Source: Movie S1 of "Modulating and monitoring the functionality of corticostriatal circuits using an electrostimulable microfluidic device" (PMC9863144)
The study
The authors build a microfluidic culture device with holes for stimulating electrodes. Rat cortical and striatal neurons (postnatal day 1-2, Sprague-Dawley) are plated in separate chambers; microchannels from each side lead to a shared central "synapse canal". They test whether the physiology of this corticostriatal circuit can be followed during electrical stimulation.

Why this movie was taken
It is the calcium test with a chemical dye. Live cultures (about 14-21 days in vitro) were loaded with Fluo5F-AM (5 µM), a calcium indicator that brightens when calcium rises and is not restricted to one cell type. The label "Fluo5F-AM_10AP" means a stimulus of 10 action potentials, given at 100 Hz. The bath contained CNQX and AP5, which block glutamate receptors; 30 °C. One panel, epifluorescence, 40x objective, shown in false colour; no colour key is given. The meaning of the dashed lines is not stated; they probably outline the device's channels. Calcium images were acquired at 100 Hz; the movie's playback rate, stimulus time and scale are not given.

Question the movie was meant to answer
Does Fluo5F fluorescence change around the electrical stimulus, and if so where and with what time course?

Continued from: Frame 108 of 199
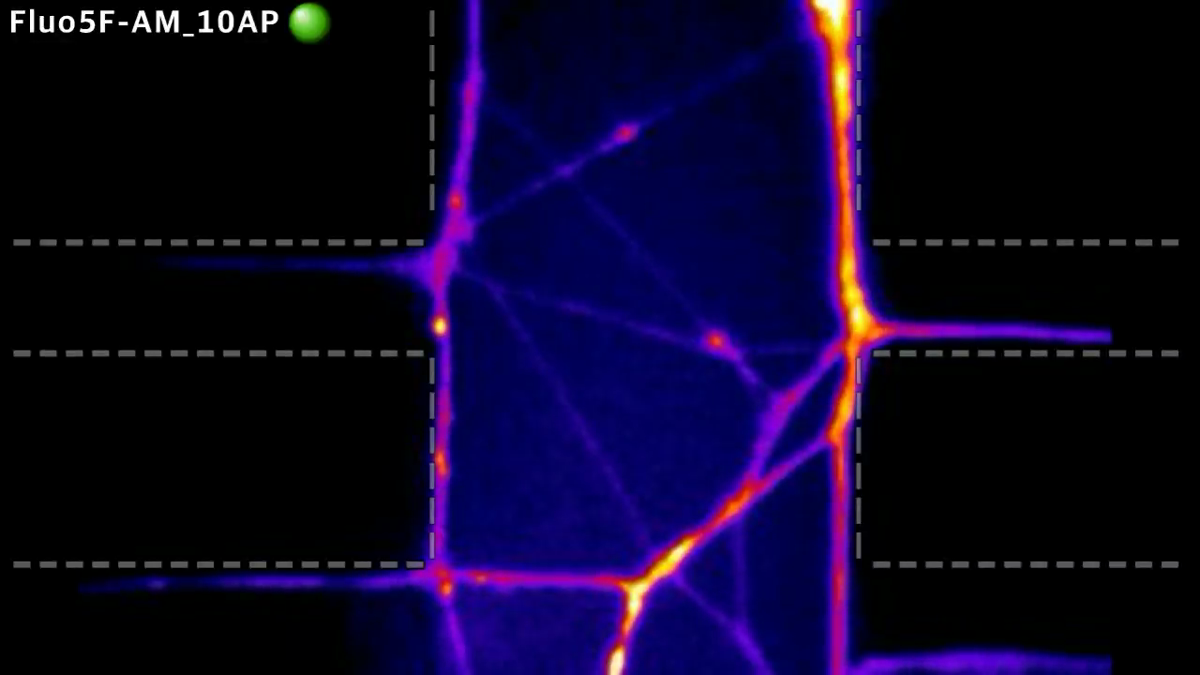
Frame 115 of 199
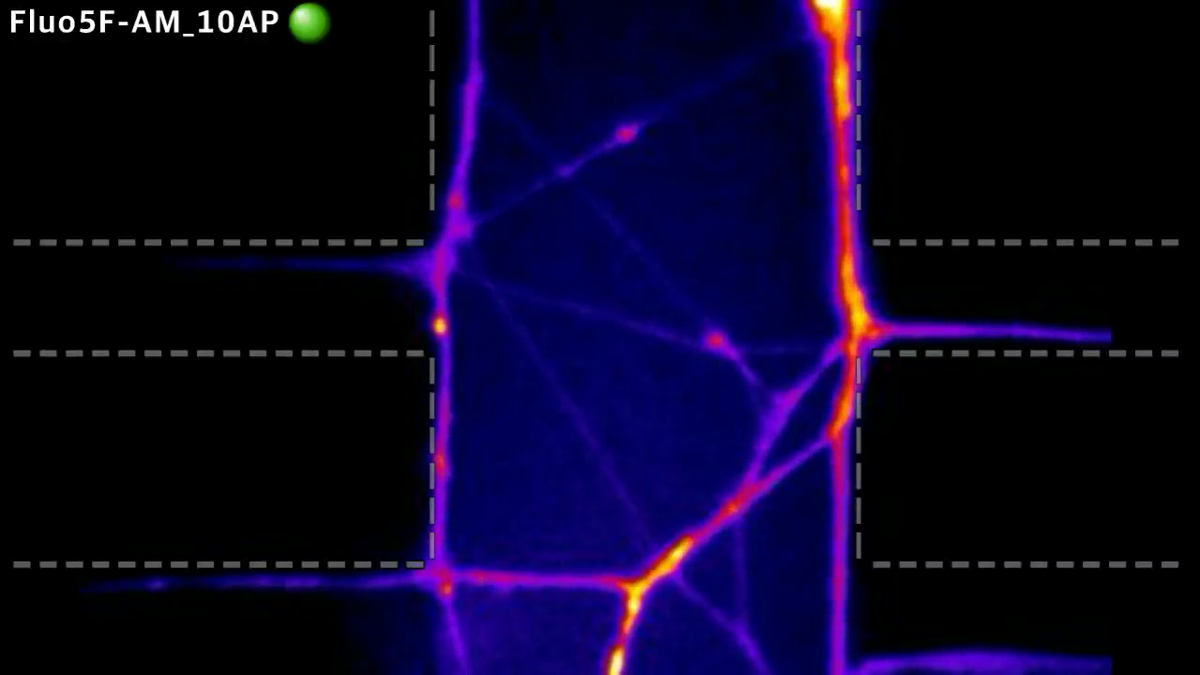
The excited axons have passed their calcium peak and begun to clear the load. Fluo5F goes on rising to a single crest at frame 110, reached together by the wall bundles, the branched fibre, the channel fibres and, within a frame, the swellings, and then falls: about a quarter of the rise is gone by now. Entry has presumably stopped with the last spike, leaving buffers, membrane pumps and exchangers, and perhaps mitochondria and ER, to lower free calcium. The fibres held a flat baseline before the stimulus, so bleaching cannot explain this drop.

A rise of about ten frames would fit ten spikes at one 10 ms image per frame, but the marker is still on while calcium falls, so its duration is not a reliable measure of the train.

The fall is gentler than the first jump, as expected when channels open quickly and clearance is slower; Fluo5F itself binds calcium and may prolong it. Both mid-canal varicosities dim as well, the farther one losing only slightly less of its rise than the nearer.

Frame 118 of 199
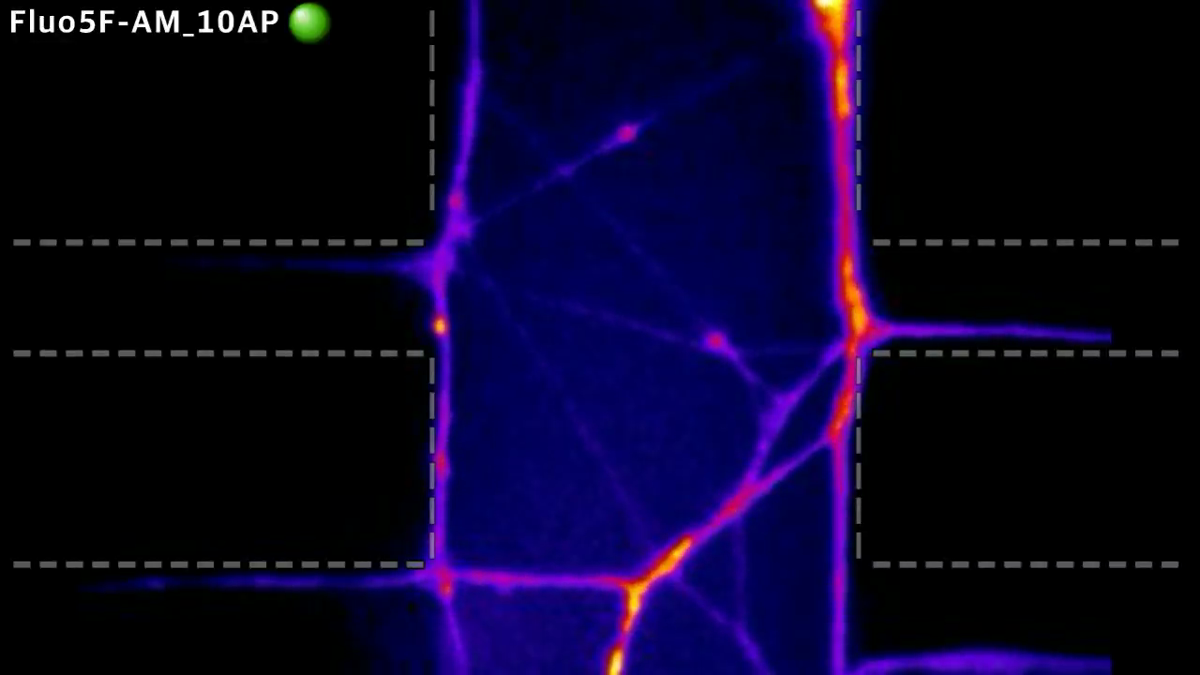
The excited axons are clearing calcium quickly, with no sign of renewed entry: in these three frames Fluo5F loses almost a fifth of the rise that remained, which leaves about 60% of the peak rise. The high-signal stretches of the brighter wall bundle shrink back toward the channel junction and its far end while the shaft between them dims. The bundle fades in place, with no retreating front, so clearance is probably local: pumps and exchangers act all along the membrane while buffers hold part of the load. The thick process beyond the lower wall, which barely responded, stays level, so this is not a general loss of light.

The finest mid-canal axons are sinking back into the background. Their high surface-to-volume ratio should favour fast extrusion, but they were also closest to the detection limit, so their disappearance does not prove faster clearance. The nearer mid-canal varicosity and the swelling below the opposite channel mouth lose at least as much in proportion as the shafts; they stay brighter because they started brighter, from greater calcium entry or simply more dye. The farther varicosity lags, keeping about 70% of its rise.

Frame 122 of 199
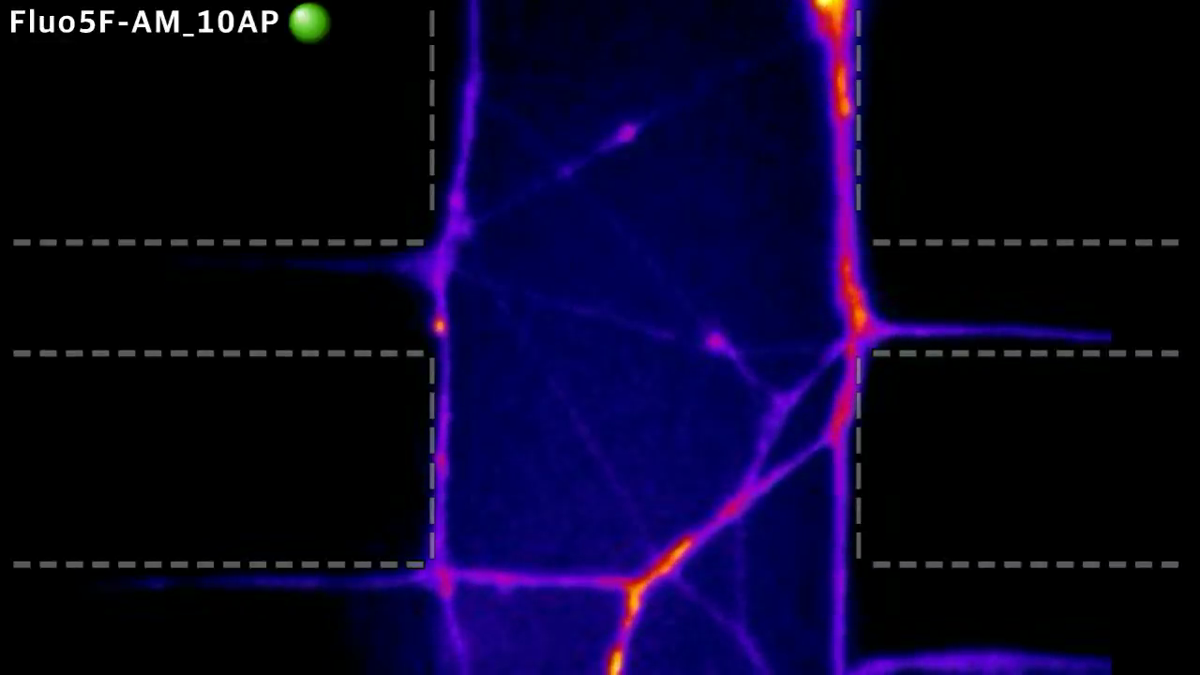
The excited axons have now cleared about half of their calcium rise, twelve frames after the peak and without a second rise. Fluo5F drops along the brighter wall bundle, in the branched fibre, in the channel fibres and in the swelling below the opposite channel mouth, each losing roughly a fifth or more of what remained at frame 118. The nearer mid-canal varicosity keeps pace with them, whereas the farther one still holds nearly 60% of its rise.

Recovery is incomplete. Fine axons that were hard to see before the stimulus can still be traced, though they flicker near the detection limit, so residual calcium persists. If each frame is 10 ms, half-clearance took about 0.12 s. That is brisk compared with large hippocampal mossy fibre boutons, where Fluo-5F signals after a single spike decay with a time constant near 0.5 s, though those boutons are bigger and were filled with far more dye [PMC7685170]. In general, such residual calcium can briefly enhance further transmitter release, but this movie cannot show release. The steady decline gives no sign of renewed firing or a large, delayed release from internal stores.

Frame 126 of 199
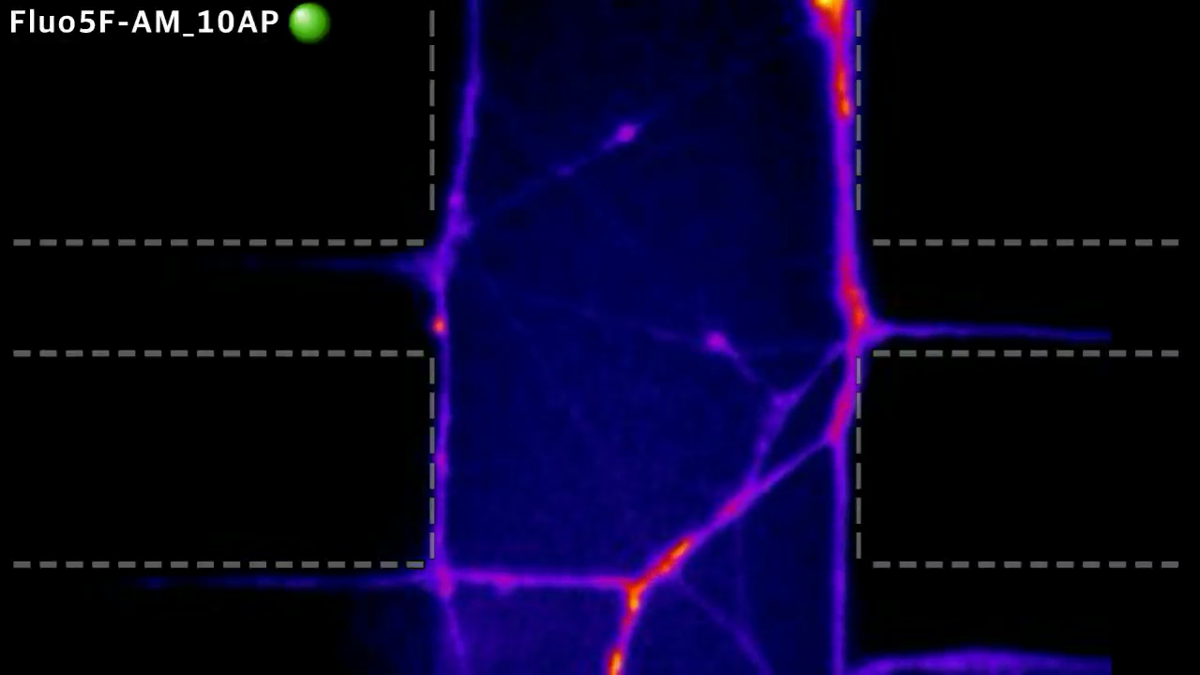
The excited axons keep clearing calcium at a steady pace with no renewed entry: over these four frames another fifth of the remaining Fluo5F rise goes, leaving about 40% of the peak. The fall is shared by the brighter wall bundle and its channel junction, the fork and trunk of the branched fibre, the swelling below the opposite channel mouth, and the channel fibres on that side, which can be followed less far. Losing a similar fraction everywhere suggests that axons of different calibre clear calcium by much the same process.

The thin axon running obliquely toward the fork has now nearly vanished into the background, whereas the one reaching the nearer mid-canal varicosity remains partly traceable. Such fibres start close to the detection limit, so this difference may reflect dye content or focus rather than faster extrusion.

The swellings still outshine their shafts, but they are fading along with them. Sustained brightness in a bouton could come from retained calcium or simply from more dye; comparing each with its own pre-stimulus level separates the two, and the farther varicosity then stands out, with rather more than half of its rise still present.

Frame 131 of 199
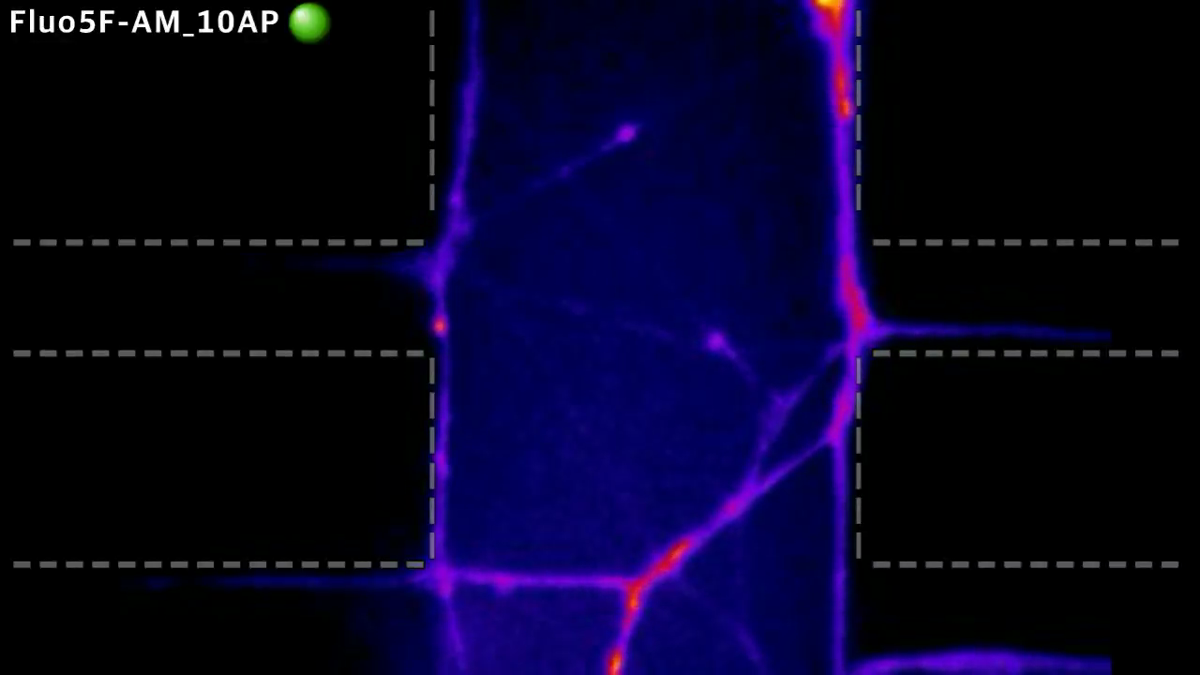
The excited axons have now lost about two thirds of their calcium rise, again shedding close to a fifth of what remained and showing no renewed entry. Fluo5F falls along the brighter wall bundle, at its channel junction, and in the fork and trunk of the branched fibre, while the weakly responding thick process beyond the lower wall stays level. The steps look gentler mainly because less calcium is left: removal by pumps and exchangers below saturation takes a roughly constant fraction per unit time, and here that fraction has slowed only a little since the peak. Calcium leaving buffers, including the dye, could account for the slight slowing.

The nearer mid-canal varicosity falls with the shafts, but the farther one still keeps half of its rise, against about a third elsewhere. Because this compares the spot with its own resting level, dye content alone cannot explain it. Stronger buffering, weaker extrusion or partial dye saturation at the peak might. The thin axons leading to both flicker in and out near the detection limit.

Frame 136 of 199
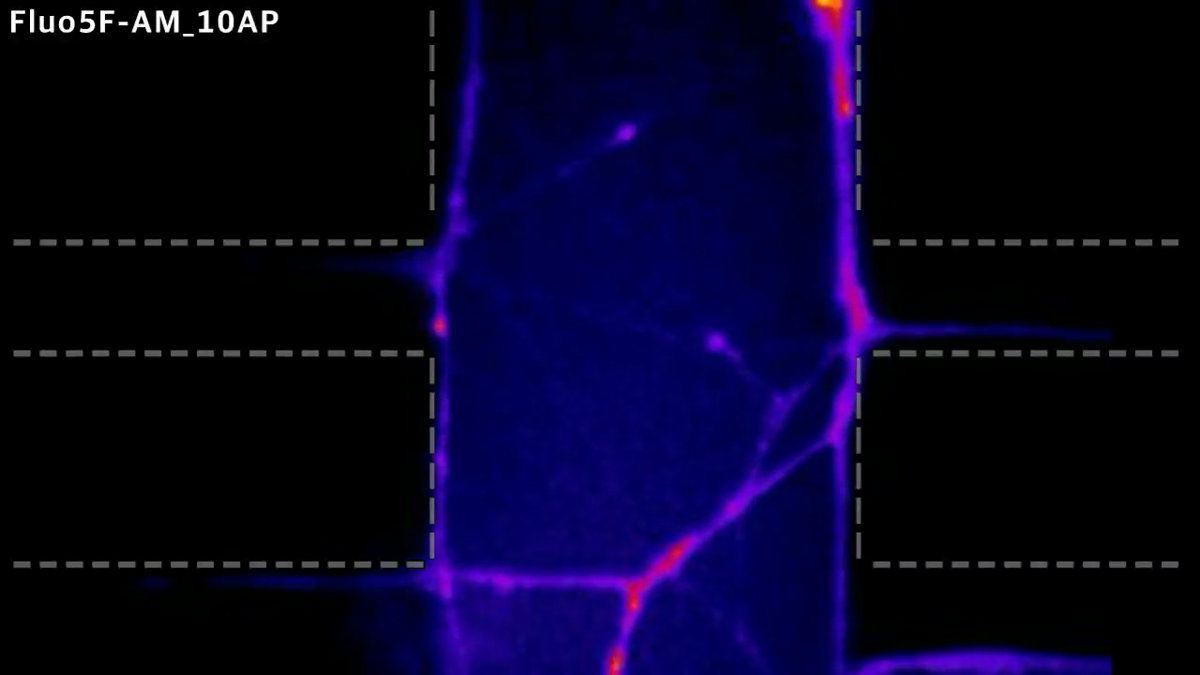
The excited axons are still clearing calcium: over these five frames they lose a further fifth of the remaining rise, which is well above the flicker and leaves about a quarter of the peak. Fluo5F falls along the brighter wall bundle, in the fork of the branched fibre and in both mid-canal varicosities, the farther of which still lags. The thin axon to the nearer varicosity flickers at the detection limit.

The marker goes out at frame 132, after 31 frames, and the axons show no matching change in calcium. If it spanned the train, calcium should have kept entering until about now and only then begun to fall; instead it peaked about 20 frames earlier. The marker is therefore probably a display cue that starts with the stimulus and outlasts it. At 10 ms per frame it would last about 0.3 s, three times the train.

The decline remains close to a simple exponential, as expected when pumps and exchangers act on a small load partly held by internal buffers and the dye.

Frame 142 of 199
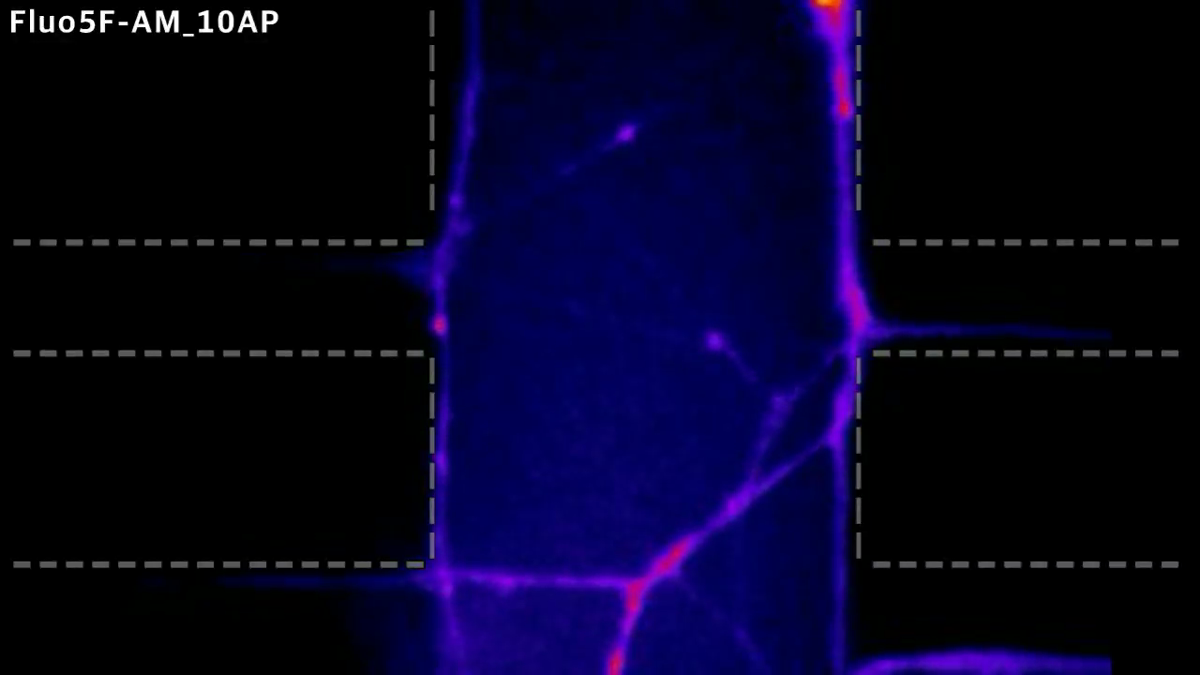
The excited axons go on clearing calcium, losing over a fifth of the remaining rise in these six frames and reaching about 20% of the peak. The channel junction of the brighter wall bundle, the fork, the trunk and the nearer mid-canal varicosity all dim together, and the fibre in the lower channel on the opposite side can be followed less far from the canal. The farther varicosity also falls but still holds almost 40% of its rise. Bleaching can contribute very little, because the same fibres lost nothing measurable over the whole pre-stimulus stretch.

No axon shows a second rise, so the train has not visibly set off continued firing. CNQX and AP5 would prevent glutamatergic reverberation. GABA receptors are not blocked by these drugs, so GABA released by striatal or cortical interneurons could also help keep the network quiet, but the movie cannot test this.

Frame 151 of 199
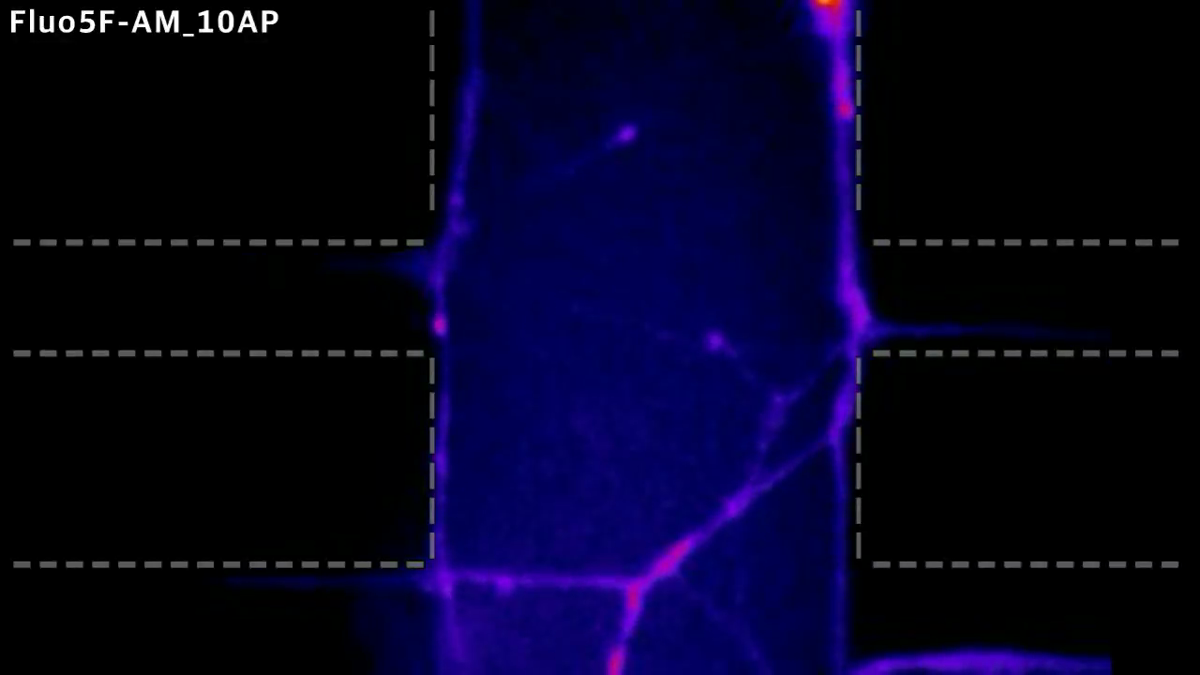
The excited axons are in the last part of calcium clearance, losing about a quarter of the remaining rise over these nine frames, with no new entry; roughly 15% of the peak rise is left. Fluo5F falls most visibly at the channel junction of the brighter wall bundle and in its high-signal stretch nearer the far end. The fork of the branched fibre and the swelling below the opposite channel mouth dim too. These places had some of the strongest signals at the peak, so they have the most visible signal left to lose; this need not mean faster pumping.

Both mid-canal varicosities also fall, the nearer with the shafts and the farther still at about 30% of its rise. The thin axon running through the nearer one flickers in and out, remaining faintly traceable on both sides of it, although noise prevents a firm reading there. About 40 frames have passed since the peak, or 0.4 s if each is 10 ms. The decline is now a little slower in proportion than just after the peak, which is plausible for extrusion prolonged by internal buffers and the dye.

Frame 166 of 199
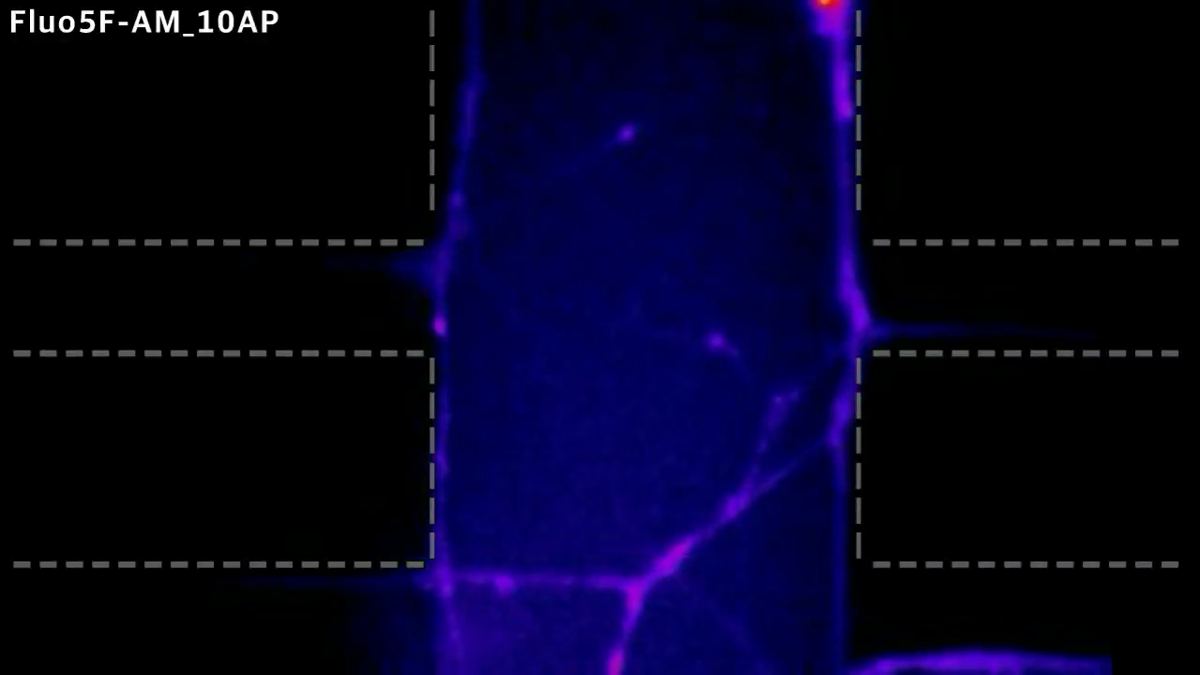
The excited axons are still clearing calcium, and only about a tenth of the peak rise remains. Fluo5F falls along the brighter wall bundle, in the fork and trunk of the branched fibre and in the swelling below the opposite channel mouth, while the channel fibres can be followed less far. The thick, weakly responding process beyond the lower wall stays nearly level, and the excited fibres themselves did not fade before the stimulus, so bleaching alone is unlikely to explain the decline.

The thin axon on the far side of the nearer varicosity is now mostly lost in the background, and its link to the branch tip is broken and faint. That link was only intermittently traceable at rest, so its calcium is probably approaching baseline, although noise hides any small remainder. The two varicosities differ: the nearer has come down to little more than a tenth of its rise, whereas the farther still keeps more than a fifth.

About 55 frames after the peak (0.55 s if each is 10 ms), there is still no second rise, which fits a single, self-limited calcium load being extruded.

